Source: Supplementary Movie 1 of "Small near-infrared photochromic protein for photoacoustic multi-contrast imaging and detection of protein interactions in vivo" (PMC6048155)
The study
The authors develop near-infrared probes for photoacoustic tomography, which detects ultrasound produced when tissue absorbs laser pulses. The probes are bacterial phytochromes, proteins that light can convert between two absorbing states. They compare full-length RpBphP1 with DrBphP-PCM, the shorter photosensory core of a Deinococcus radiodurans phytochrome.

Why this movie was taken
It is part of the test of the probes in cultured cells. Three samples embedded in gelatin are imaged in cross-section: bovine blood (labelled Hemoglobin; no phytochrome), and human U87 glioblastoma cells stably expressing RpBphP1 or DrBphP-PCM. Pulses at 780 nm (20 Hz) both make the images and drive the phytochromes towards the OFF state; 630 nm light drives them back to the ON state, in repeated cycles. Top: the three samples, on a black-red-yellow scale with no colour bar, apparently showing photoacoustic signal. Bottom: 'Fractional change' against time (0 to about 26 s), with lines matching the boxes: white dotted, blood; blue dash-dot, RpBphP1; red solid, DrBphP-PCM. The normalisation is not stated. Scale bar 1 mm.

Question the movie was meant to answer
How does the photoacoustic signal of each sample behave over time under this illumination, and do the samples differ?

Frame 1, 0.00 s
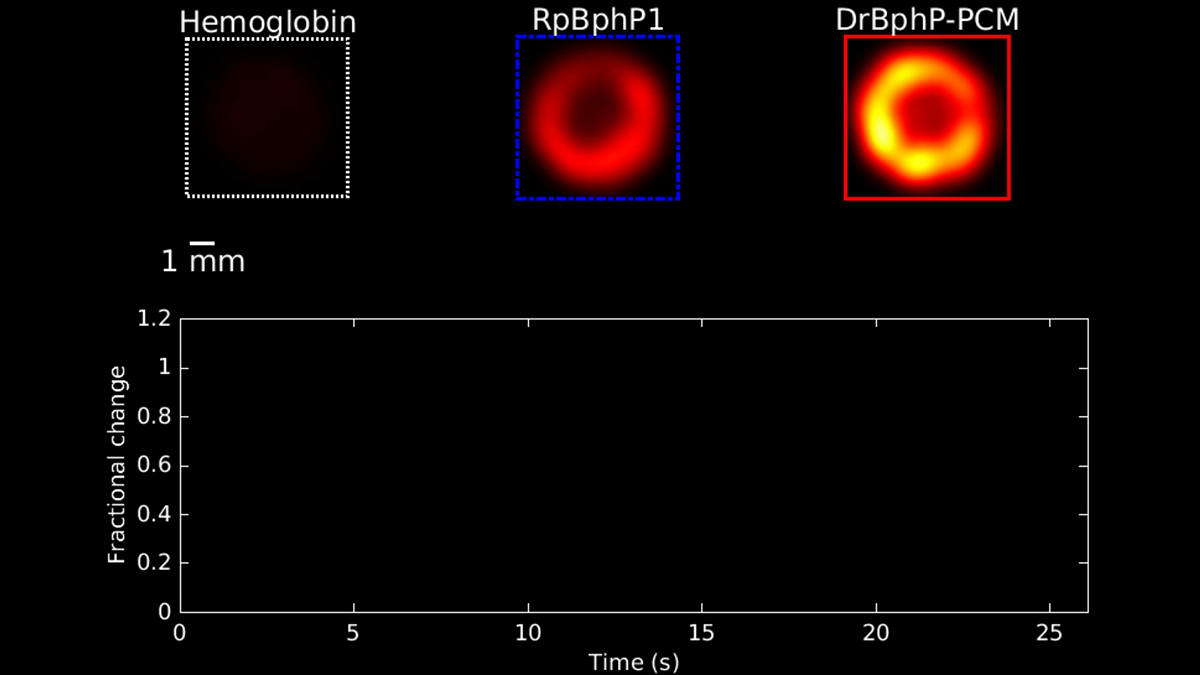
The two cell samples absorb 780 nm light strongly at the start, as expected if much of their phytochrome is in the ON state. Each phytochrome holds biliverdin, a heme breakdown product that human cells make themselves. Light isomerises this chromophore, and the protein relaxes around it into either Pfr, which absorbs near 780 nm (ON), or Pr, which absorbs further to the red side of the visible (OFF). From other work, RpBphP1 rests in Pfr, whereas DrBphP rests in Pr, so the DrBphP-PCM cells were probably primed with 630 nm light.

Absorbed pulses heat the sample slightly, and its expansion launches the ultrasound. The same pulses should push Pfr to Pr, so imaging itself will test how fast and how far each protein switches. Hemoglobin has no such photocycle and serves as the non-switching control.

DrBphP-PCM cells now give the strongest signal, RpBphP1 cells a weaker one and blood almost none. Cell density, expression, biliverdin loading or blood dilution could each contribute, so this ranking is not per molecule. The stronger rims probably reflect light attenuation and detector bandwidth rather than cell arrangement. The plot is still empty, so no switching has yet been shown.

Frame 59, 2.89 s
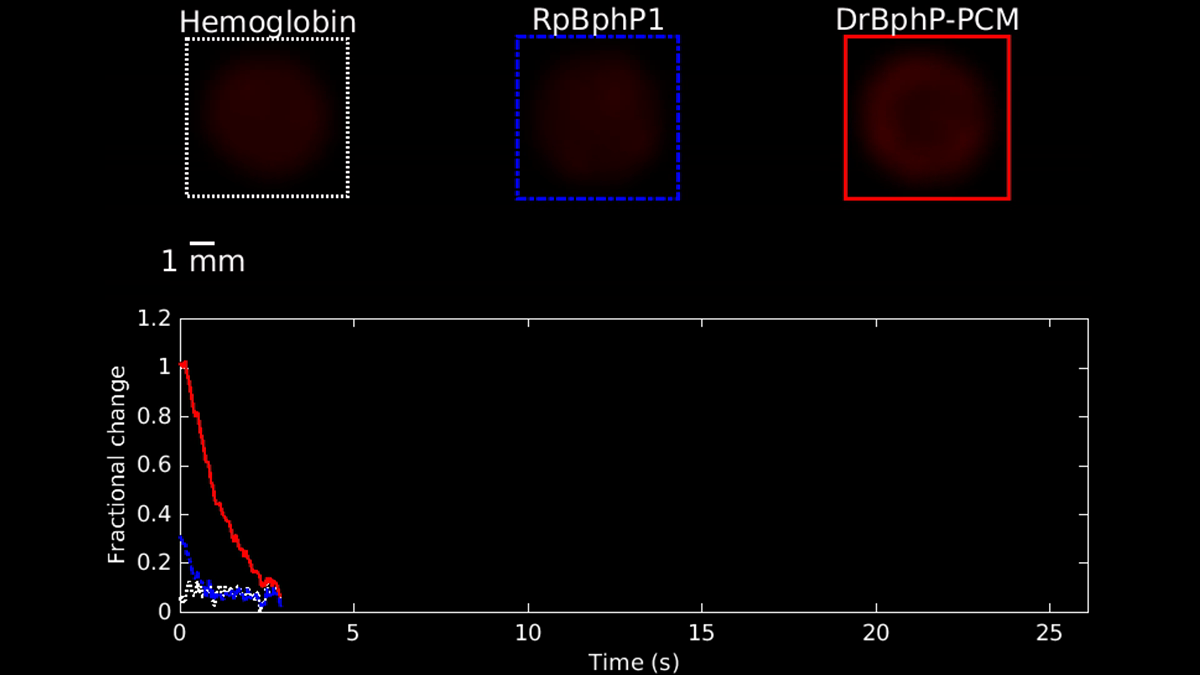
The 780 nm pulses are switching both phytochromes OFF. When Pfr absorbs a pulse, its biliverdin can isomerise and the protein relaxes to Pr, which absorbs these pulses poorly, so each pulse leaves less Pfr to heat the sample. Blood fluctuates near 0.1 without a sustained fall, which argues against a shared laser or detector drift.

RpBphP1 falls from about 0.3 to blood level within 0.8 s, roughly 15 pulses. DrBphP-PCM starts near 1, halves in about 1 s (20 pulses) and nears blood level by 2.9 s, a decline about four times larger but slower. Such gradual decay suggests that each pulse converts only a small fraction of the molecules. The slower DrBphP-PCM decay could reflect a lower switching efficiency or less light reaching each molecule in a strongly absorbing sample; these curves cannot separate them.

Photobleaching would also lower the signal, so recovery under 630 nm light is the decisive test, and none has appeared yet.

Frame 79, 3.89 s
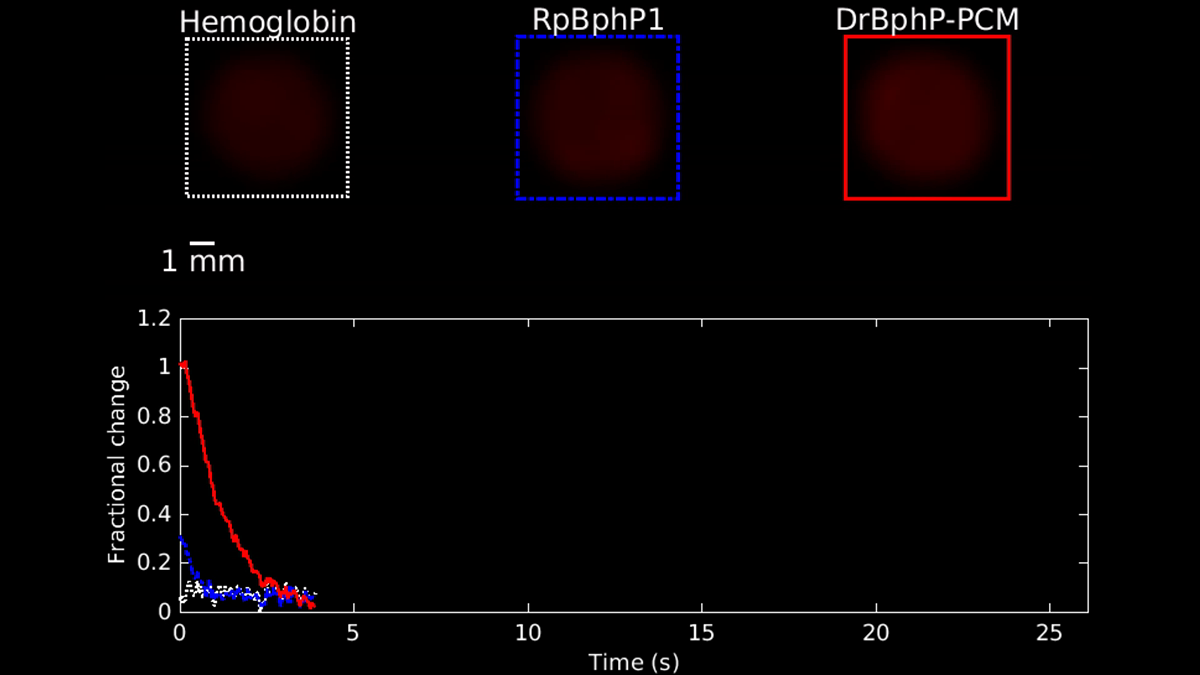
DrBphP-PCM has now largely completed its OFF switch: its trace slides from about 0.1 into the blood range and ends near 0.02 after some 75 pulses. Its image also loses its brighter rim by about 3.2 s and becomes an even, faint disc, so the rim depended on strong Pfr absorption, not a fixed cell pattern. RpBphP1 stays at its floor, overlapping blood. Continued pulses probably hold both proteins near a photostationary state: little Pfr is left to convert, while Pr still absorbs 780 nm weakly and can occasionally switch back. Residual Pr, other cell absorbers and noise could all set this floor, and the unstated normalisation makes the small dip below blood hard to interpret.

From 3.84 to 3.89 s both cell samples look slightly brighter, while blood barely does. The brightening is even, without the rim that Pfr gave, and the traces have not risen, so early Pfr is unlikely. The images are probably smoothed over neighbouring pulses, since all three samples also started artificially dim, which makes the traces the safer guide. Photobleaching is not yet excluded.

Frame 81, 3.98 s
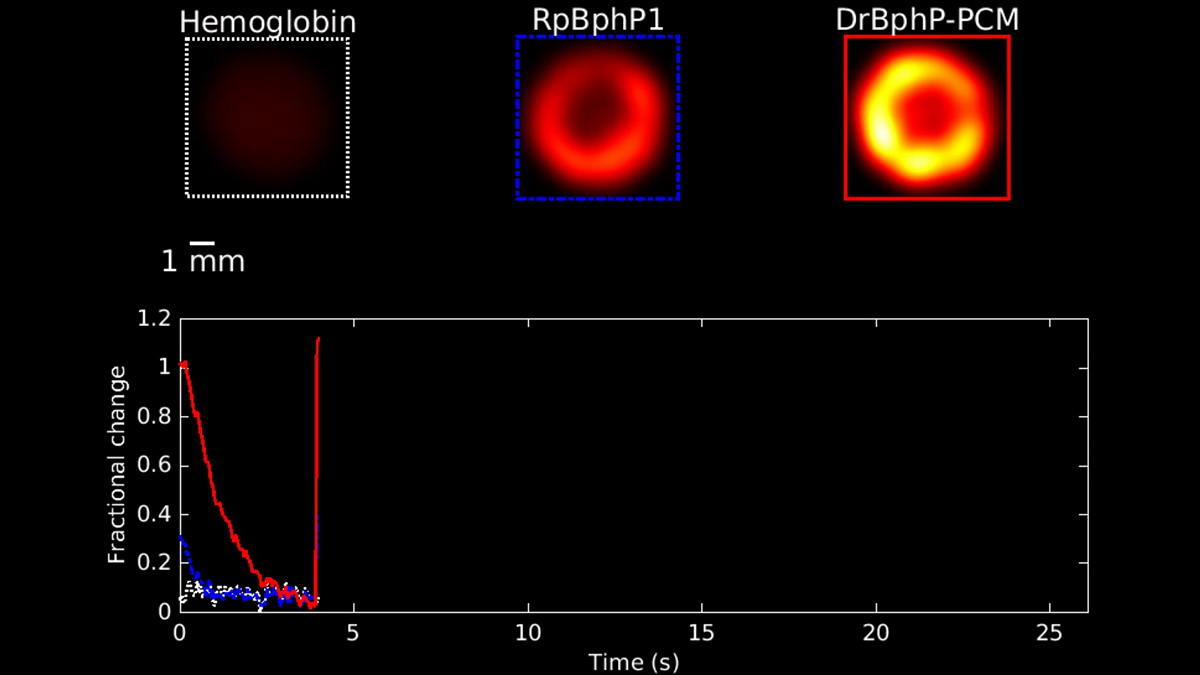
Both phytochromes have returned to the ON state: biliverdin has isomerised back and the proteins have relaxed into Pfr, which again absorbs the 780 nm pulses and heats the cells. Between 3.89 and 3.93 s, DrBphP-PCM jumps from its floor to about 1.1 and RpBphP1 to roughly 0.4 (partly hidden behind the other trace), while blood stays near 0.06, so a general rise in laser power is unlikely.

Recovery to at least the starting levels shows that the earlier decay was mainly reversible switching, not photobleaching. The slight overshoot may mean that priming was incomplete before the first cycle. The bright rim returns too, supporting its link to Pfr absorption.

The one-step rise probably does not measure ON-switching speed, because the 630 nm exposure may have been left out of the time axis. The faint brightening just before the jump is explained without early Pfr if the images are smoothed over about five pulses in time: the first bright images then raise the last dim ones slightly, whereas the traces jump cleanly. A renewed decline is not yet visible.

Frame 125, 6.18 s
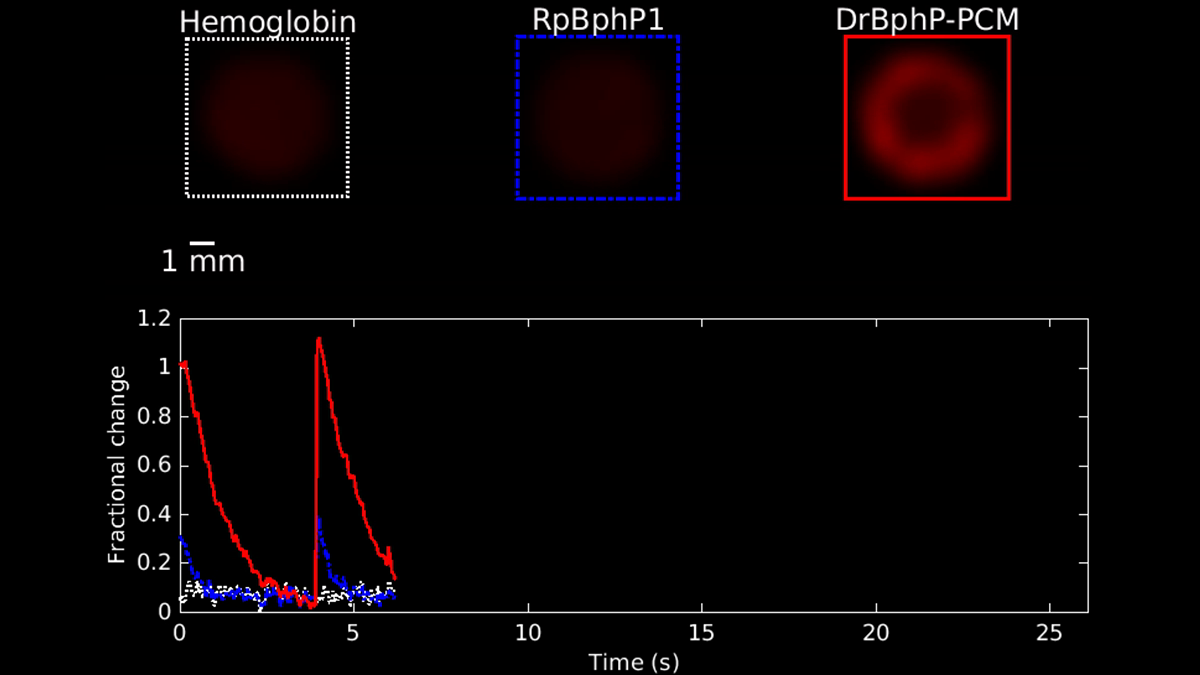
The 780 nm pulses are switching both phytochromes OFF for a second time, so the Pfr regenerated by 630 nm light is fully photoactive. RpBphP1 falls from about 0.4 to near blood level in roughly 1 s, most of it in the first half second. DrBphP-PCM falls from about 1.1 to half in roughly 1 s (20 pulses) and reaches about 0.14 by 6.18 s, still slightly above blood, which stays near its baseline.

The DrBphP-PCM half-time closely matches the first cycle despite the higher start, as expected if each pulse converts a similar fraction of the remaining Pfr. The kinetic difference between the samples therefore repeats.

The DrBphP-PCM rim and centre dim together, and the rim is still visible at 6.18 s. A strongly shaded centre should have switched later, so shading now looks less likely to explain either the rim or the slow decay. Detector bandwidth and lower switching efficiency are probably better candidates, though the colour scale makes this only a rough test.

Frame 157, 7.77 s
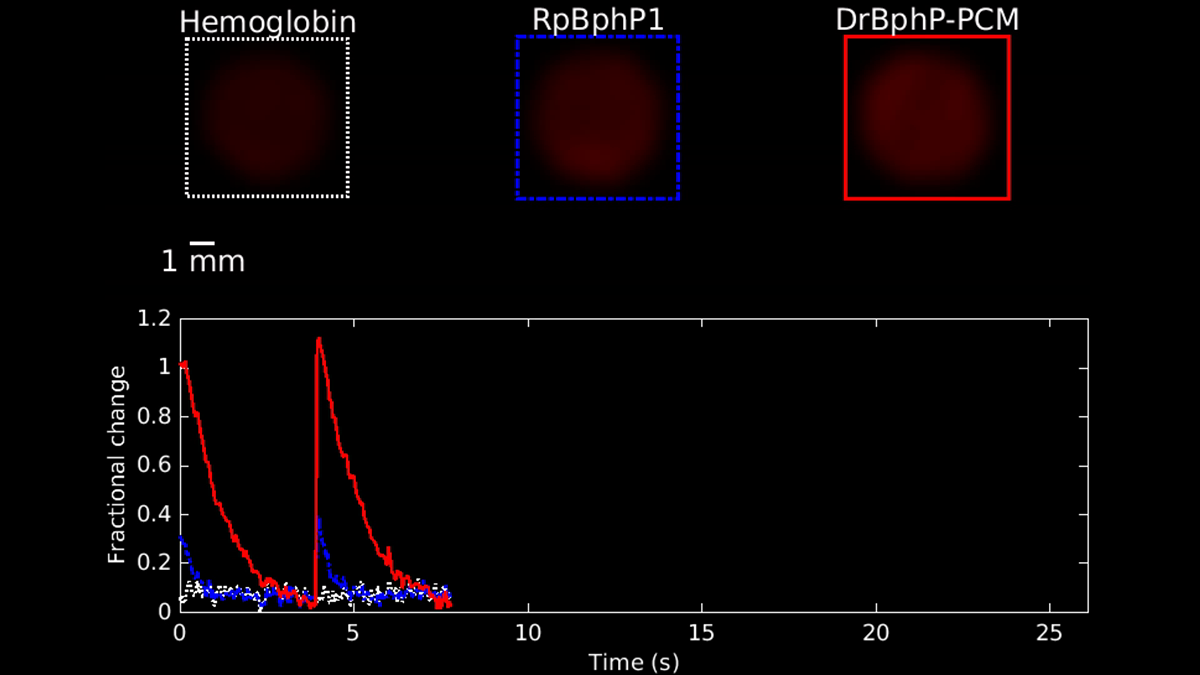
DrBphP-PCM has largely completed its second OFF switch. Its trace falls from about 0.14 to blood level by roughly 7 s, then drops to about 0.03 after some 75 pulses, while RpBphP1 and blood stay at their baselines. The decline slows because each pulse probably converts a similar fraction of a shrinking Pfr pool. DrBphP-PCM returns to nearly the same floor as in the first cycle, so no unswitchable, absorbing fraction is visibly building up. Its last points again dip below blood, but averaged over the last 0.7 s its trace lies close to that of RpBphP1, and the OFF images of DrBphP-PCM and blood are about equally faint, so the dip is weak evidence for a baseline difference.

The DrBphP-PCM rim fades with the remaining Pfr and is gone by about 7.2 s. From 7.72 to 7.77 s, both cell samples brighten slightly without a rise in their traces, at the same phase as before the first recovery. The DrBphP-PCM brightening is even, whereas at similar brightness during the decay it still had a rim. It is therefore probably the same smoothing of the images over neighbouring pulses, not early Pfr. A second recovery is not yet shown.

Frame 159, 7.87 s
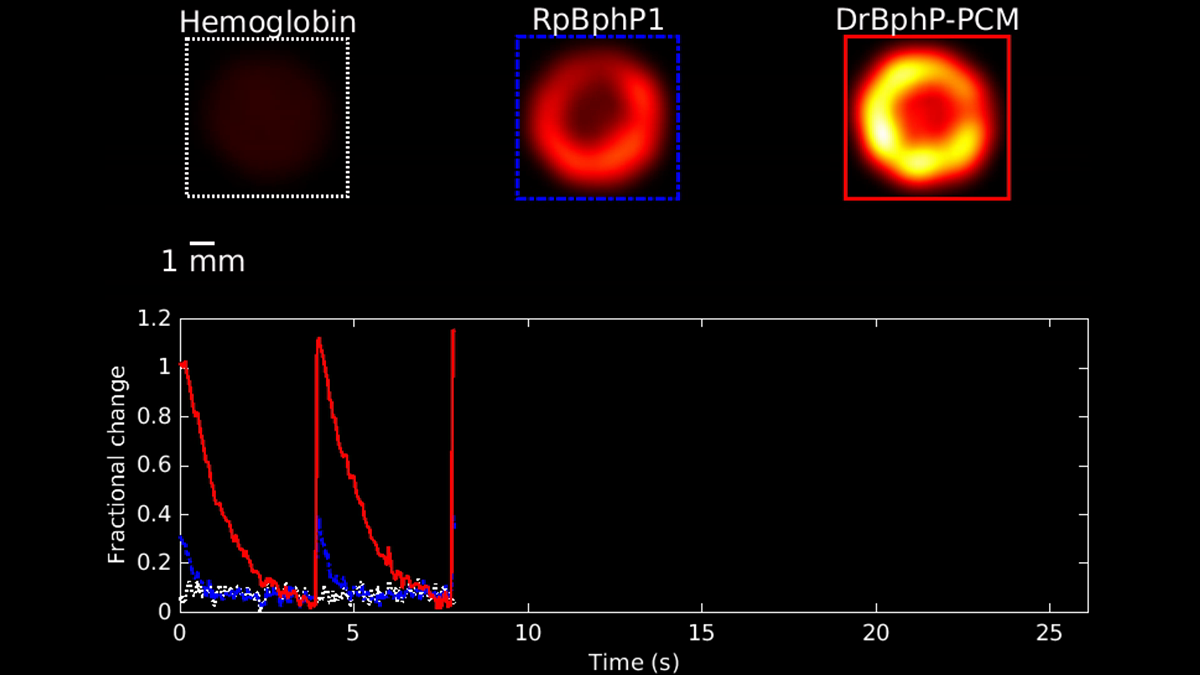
Both phytochromes have been reset to the ON state a second time: 630 nm light has isomerised their biliverdin, and the proteins have relaxed into Pfr, which absorbs the 780 nm pulses strongly again. DrBphP-PCM goes from its floor to about 1.15 in a single step at 7.82 s and RpBphP1 to roughly 0.4, with their rims restored, while blood stays near 0.05.

DrBphP-PCM has now peaked at about 1.0, 1.1 and 1.15, so two rounds of switching have caused no visible loss of photoactive protein or chromophore. The gain from the second to the third peak is small and could be noise.

The earlier idea of incomplete priming fits RpBphP1 less well, because a protein that rests in Pfr should start fully ON in the dark. Some 780 nm exposure before the first plotted point could explain the lower first peak in both samples. A third decline is not yet clear.

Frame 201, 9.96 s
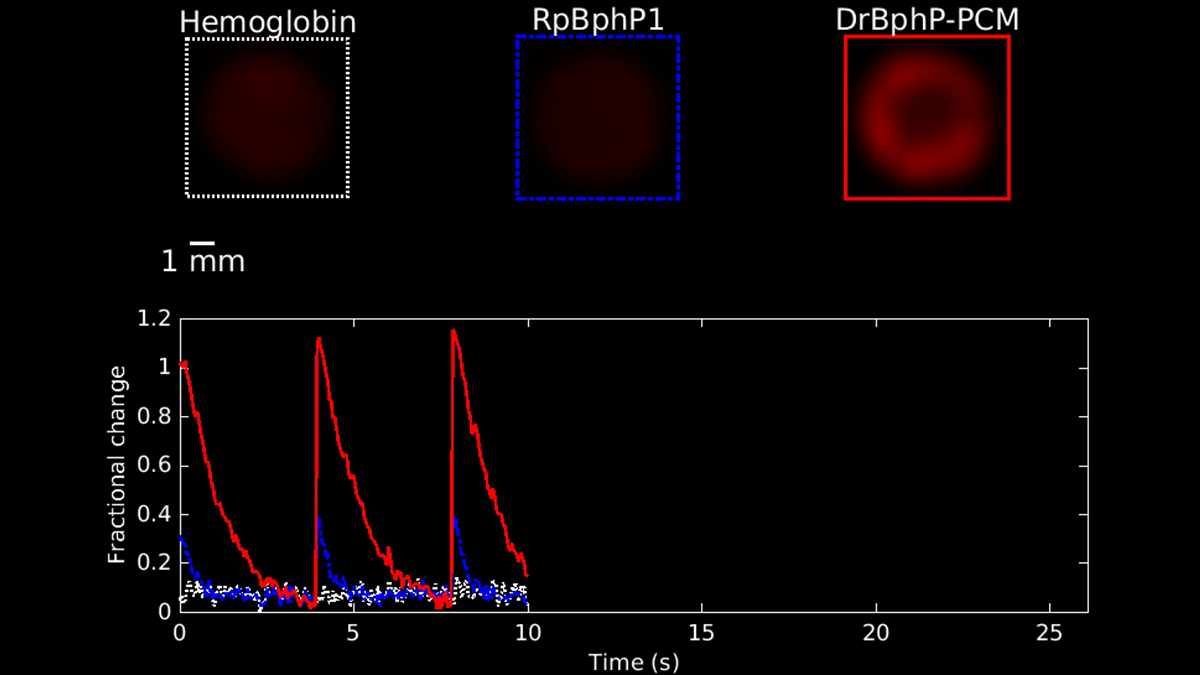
Under the 780 nm pulses, both phytochromes convert from Pfr to Pr for a third time, again at different speeds. RpBphP1 falls from about 0.4 to near blood level in roughly 1 s, losing its rim by about 9 s. DrBphP-PCM is then still near 0.45, reaching about 0.15 with a faint rim by 9.96 s. Blood stays near 0.1. The cell types can therefore be told apart by decay time as well as brightness.

DrBphP-PCM first halves in about 0.9 s (18 pulses), close to earlier cycles, so repeated switching has not visibly slowed its photochemistry. The decay is not perfectly first-order, however: above the floor, each of the first ten pulses removes about 3% of the signal and each of the next ten about 4–5%, as in the first cycle. Pfr screening deeper molecules until it is depleted could cause such a slow start, but the centre of the sample does not lag behind its rim, so simple shading of the centre is not supported. The uncertain baseline makes the last part of the curve unsafe for this test.

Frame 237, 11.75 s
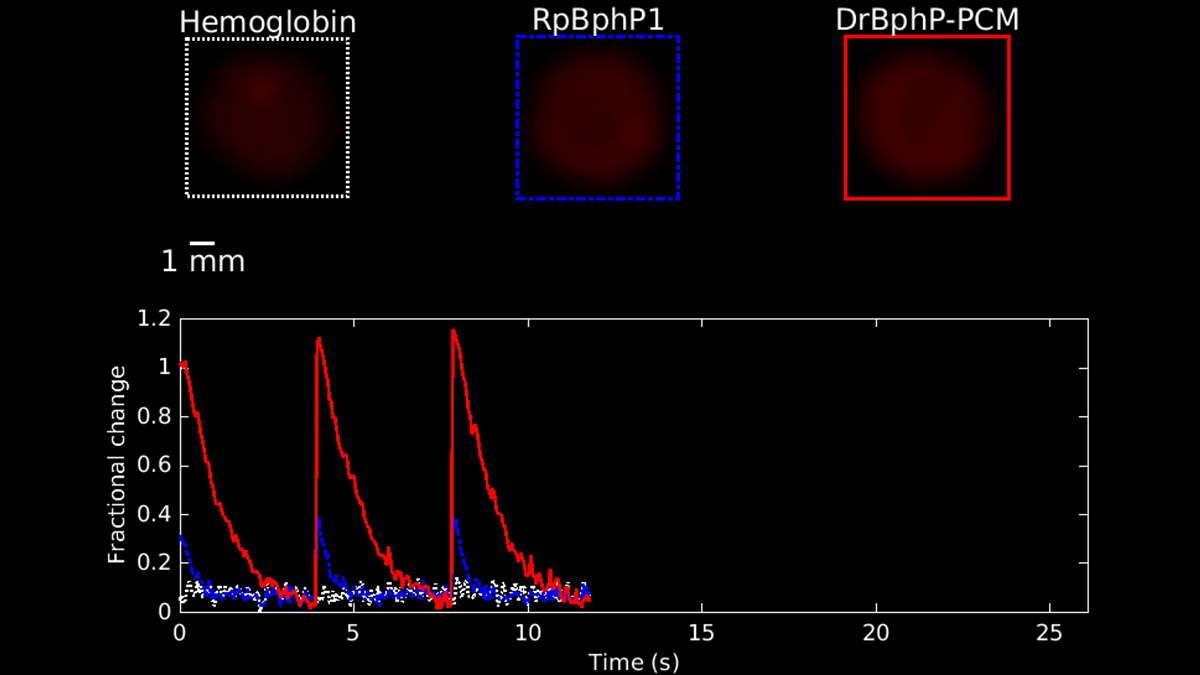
The remaining DrBphP-PCM Pfr is now nearly exhausted, completing a third OFF switch. Apart from brief rebounds to about 0.22 and 0.17, its trace declines slowly from about 0.15 into the blood range by roughly 11 s, dips to 0.02–0.04 and ends near 0.05, while RpBphP1 stays at its floor. The rebounds do not last, so they are probably noise rather than regenerated Pfr.

Blood has no photocycle, but its sample is not quite still. From about 10.5 s a small, faintly brighter patch lies near one edge, and it moves about 0.8 mm inward by 11.7 s. It is probably a clump of red cells or another compact absorber drifting through liquid blood, so local blood signal can change without any switching.

The DrBphP-PCM rim is gone by about 10.9 s, again tracking Pfr. At 11.75 s both cell samples brighten slightly and evenly without a matching rise in the traces. As this recurs at the same phase and lacks the Pfr rim, smoothing of the images over neighbouring pulses is the likely cause. A third recovery is not yet shown.

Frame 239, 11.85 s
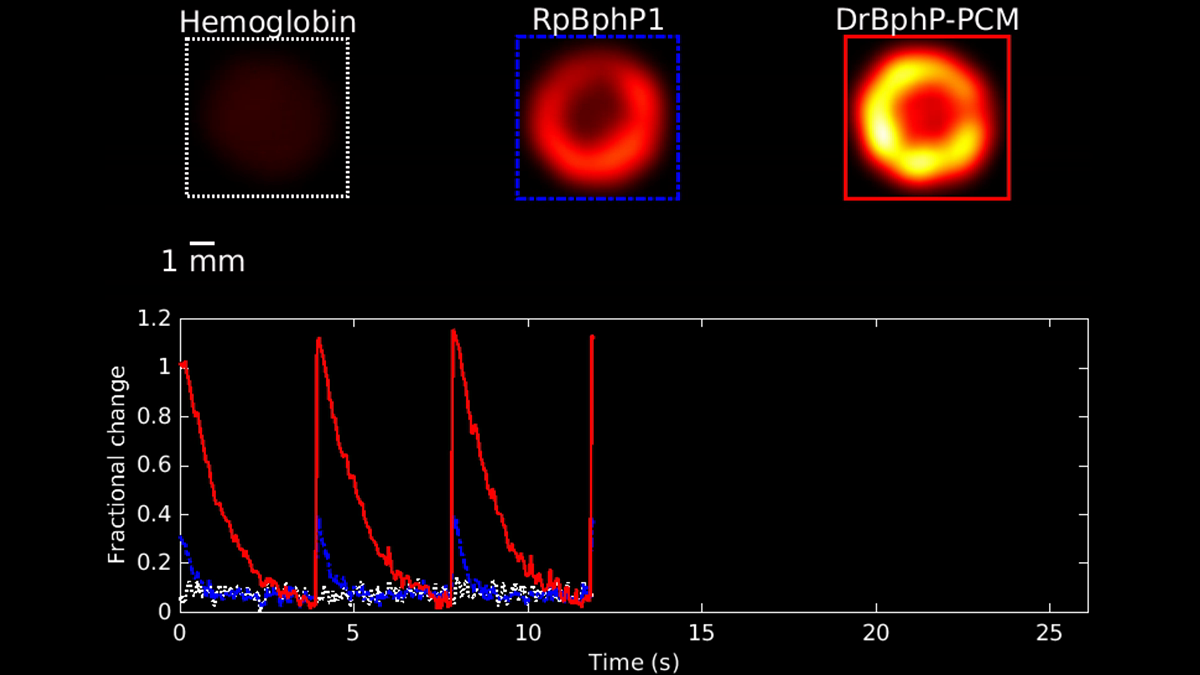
Light at 630 nm has switched both phytochromes ON for a third time, again regenerating Pfr that absorbs the 780 nm pulses. By 11.80 s, DrBphP-PCM has risen in one plotted step from its floor to about 1.13 and RpBphP1 to roughly 0.4, with both rims restored. Blood shows no comparable rise, so the contrast still comes from the phytochromes.

DrBphP-PCM has now peaked at about 1.0, 1.12, 1.15 and 1.13. The gain from the second to the third peak did not continue, so it was probably noise, and only the first peak stands apart. The level recovery suggests that each 630 nm exposure brings the protein to a similar Pfr/Pr mixture. That mixture is probably a photostationary state, because Pfr also absorbs some 630 nm light and conversion need not be complete. Three rounds have caused no visible loss of switchable protein. A fourth decline is not yet clear.

